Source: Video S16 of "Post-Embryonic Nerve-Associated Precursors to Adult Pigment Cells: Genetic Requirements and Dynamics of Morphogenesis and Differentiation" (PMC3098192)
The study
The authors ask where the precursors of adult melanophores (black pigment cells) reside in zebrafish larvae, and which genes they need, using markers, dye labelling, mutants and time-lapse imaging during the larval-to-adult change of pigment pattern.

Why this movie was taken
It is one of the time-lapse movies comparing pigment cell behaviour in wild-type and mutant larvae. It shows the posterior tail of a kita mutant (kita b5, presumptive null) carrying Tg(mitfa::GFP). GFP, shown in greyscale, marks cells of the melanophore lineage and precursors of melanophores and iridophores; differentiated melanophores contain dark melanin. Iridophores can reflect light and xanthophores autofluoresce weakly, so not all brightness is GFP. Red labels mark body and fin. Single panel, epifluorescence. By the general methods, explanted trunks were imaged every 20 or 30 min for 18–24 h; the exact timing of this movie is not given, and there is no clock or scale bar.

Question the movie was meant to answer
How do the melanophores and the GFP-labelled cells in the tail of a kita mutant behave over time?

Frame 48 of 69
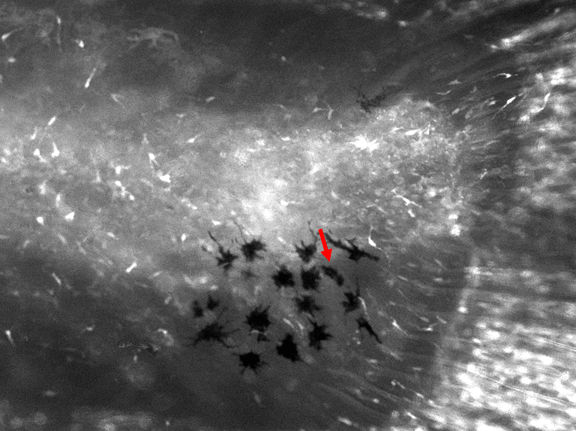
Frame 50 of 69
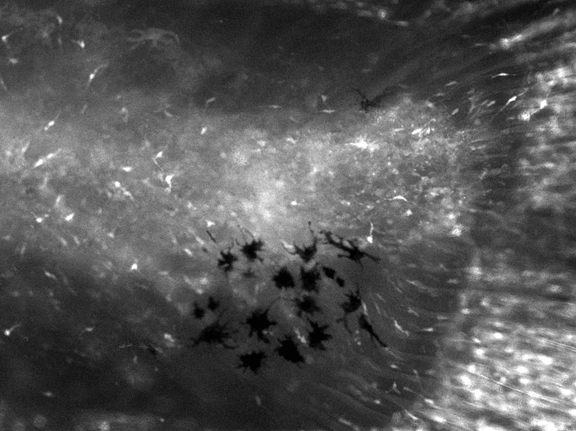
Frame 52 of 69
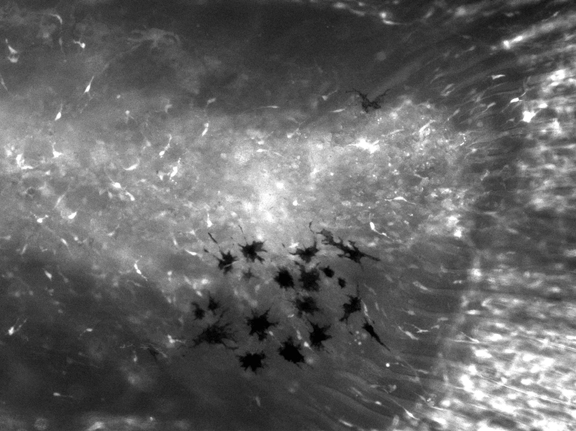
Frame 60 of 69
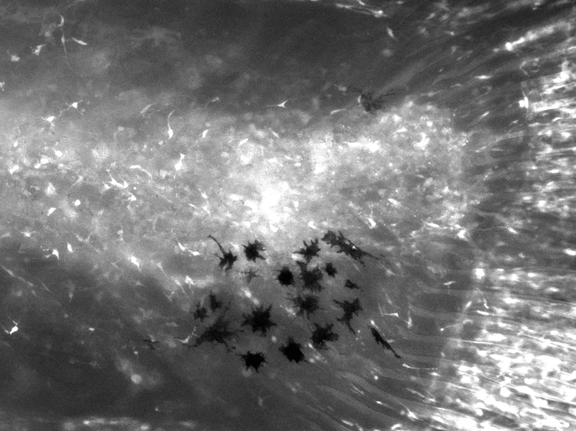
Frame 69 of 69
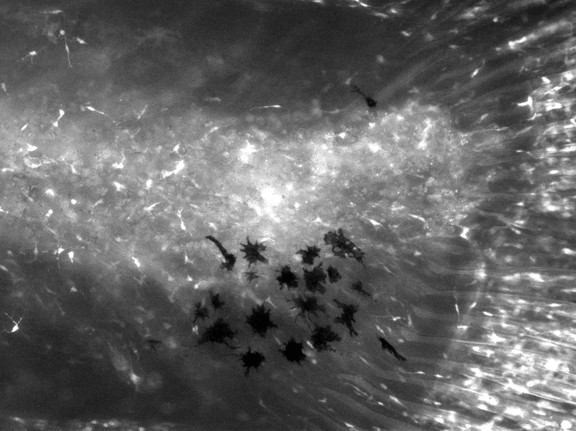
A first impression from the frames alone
The melanophores that change position most are recent daughters of division. Seen: undivided neighbours mostly reshape in place, while the lower sister of the second division becomes a spindle and translates ventrally and fin-ward, and the small fin-ward daughter of the third division also shifts fin-ward. Inference: mitosis may release a settled melanophore from its adhesions or return it briefly to a motile state, so that division rather than Kit-driven migration supplies dispersal. Both movers are also at the free edge of the cluster, so position or mutual repulsion is an alternative. The first pair moves little, which limits the idea.

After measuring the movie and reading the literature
Dividing is not what makes pigment cells move
In one mutant zebrafish tail, three of six newly divided black pigment cells shifted position while the other three stayed put, and one cell that was not seen to divide travelled just as far, so recent division does not explain the movement here.

The test that would decide this, daughters against undivided cells matched for edge distance in many tails, cannot be run on these files. What can be counted in one tail goes against the first reader's rule.

The movement itself is real. In frames 50-69, after subtracting local drift, 3 of 6 daughters move more than 10 px (27.1, 18.1, 16.3), and 1 of 12 undivided cells does (14.0); the undivided median is about 3 px. The lower sister of pair 2 carries both ends along past nearly stationary dots, so it translates.

Division does not account for it. The other 3 of 6 daughters move 2 px or less, and daughters do not differ from undivided cells as groups (p = 0.35), though so small a sample could miss an effect. One undivided edge cell moves 34.6 px over frames 30-69, against 32.6 px for the lower sister over frames 40-69. Its body crosses dorsally before the first reader's window; its later shift is partly rear retraction, and it may have divided before filming. This is the refutation the first reader named, in one cell. In Video S11, also kita, 3 undivided melanophores move about 21-36 px and do no less than the two halves of one apparent division over the same window; that division is itself uncertain. Timing is mixed: the lower sister speeds up late, while the fin-ward daughter of pair 3 moves soon after division.

All 4 movers lie on the fin-ward side of the cluster, and none of the other 14 cells passes 10 px. That is a grouping made afterwards, 3 of the 4 are daughters, and 2 of the 4 travel body-ward and not toward the fin. A fifth, ventral fin-ward cell is still. I therefore hold position as the best account at only 45%. Repulsion, open space and guidance by fin-base tissue or an adjoining GFP-bright cell are untested, and a joint effect of division and position stays possible at 12%.

The source paper reports the divisions (14% of 35 kita melanophores) and no gross motility defect in GFP+ cells; Figures 7 and 9 do not plot daughter movement. Dispersal of newly divided cells is known in skin mesenchyme, and contact-based competition in zebrafish pigment cells. What remains is a descriptive case in one cluster.

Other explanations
1. Guidance along fin-base tissue or by a GFP-bright cell, about 20%. For: the lower pair-2 sister and the fin-ward pair-3 daughter become spindles parallel to the GFP streaks; a bright GFP cell stays beside the lower sister's rear. Against: 2 of 4 movers do not follow this direction. Not separable here.
2. Division alone mobilises settled melanophores, about 10%. For: the top 3 of 18 displacements in frames 50-69 are daughters. Against: 3 of 6 daughters still; 1 undivided cell moves as far; no excess for the apparent daughters in S11.
3. Division and fin-ward position act together, about 12%. For: 3 of the 4 movers are both. Against: the undivided edge cell moves as far; inner sister still, but no fully interior daughter exists, so the interaction is untested.
4. Sister separation after cytokinesis and respreading of processes, about 10%. For: pairs 1 and 2 separate; part of the upper sister's shift is spreading. Against: both tips of the lower sister advance about 20 px or more, well after separation.
5. Drift, focus or segmentation error, about 3%. Against: nearby dots nearly fixed, stable ranking over three thresholds.

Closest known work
Nearest: PMC10553821 (opened, passages): in mouse and chicken embryonic skin, newly divided mesenchymal cells migrate fast for about 3 h and disperse more than non-dividing cells. Same idea as the first reader's; differs in cell type, species and size of sample. What is left as new here is only a description: individual displacements of six pigmented daughters in one kita tail, without support for a division effect.
PMC3098192 (opened): same movie; reports melanophore division and its rate, not daughter movement in the passages read.
PMC4853480 (opened, passages): zebrafish homotypic, contact-based competition sets number, direction of migration and spacing; melanophores spread little. Not sorted by division history in the passages read.
PMC6031402 (opened, passages): model of mouse melanoblast displacement with repulsion; undifferentiated cells.
PMC3420941 (opened, passages): isolated adult zebrafish melanophores and ex vivo precursors migrate, with Igsf11 needed; movement was not tied to division.

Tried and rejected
Whole-field phase correlation for drift: regions disagreed and one corner jumped about 50 px, so a local undivided cohort was used. First tracking run gave no output, repeated in a check. Two S11 seeds were wrong, redone; a looser S11 threshold merged cells and failed, so S11 numbers rest on one threshold. Frames before sister separation carry one shared track and were not used as daughter data. The S11 'division' may be separation of two overlapping cells, as the object is two-lobed in frame 1. Dropped from my first draft: the claim that cluster position predicts movement, and the claim that delayed movement excludes mitotic release, since it holds for only 1 of 2 fin-ward movers that could be judged. Edge-distance matching was not run.

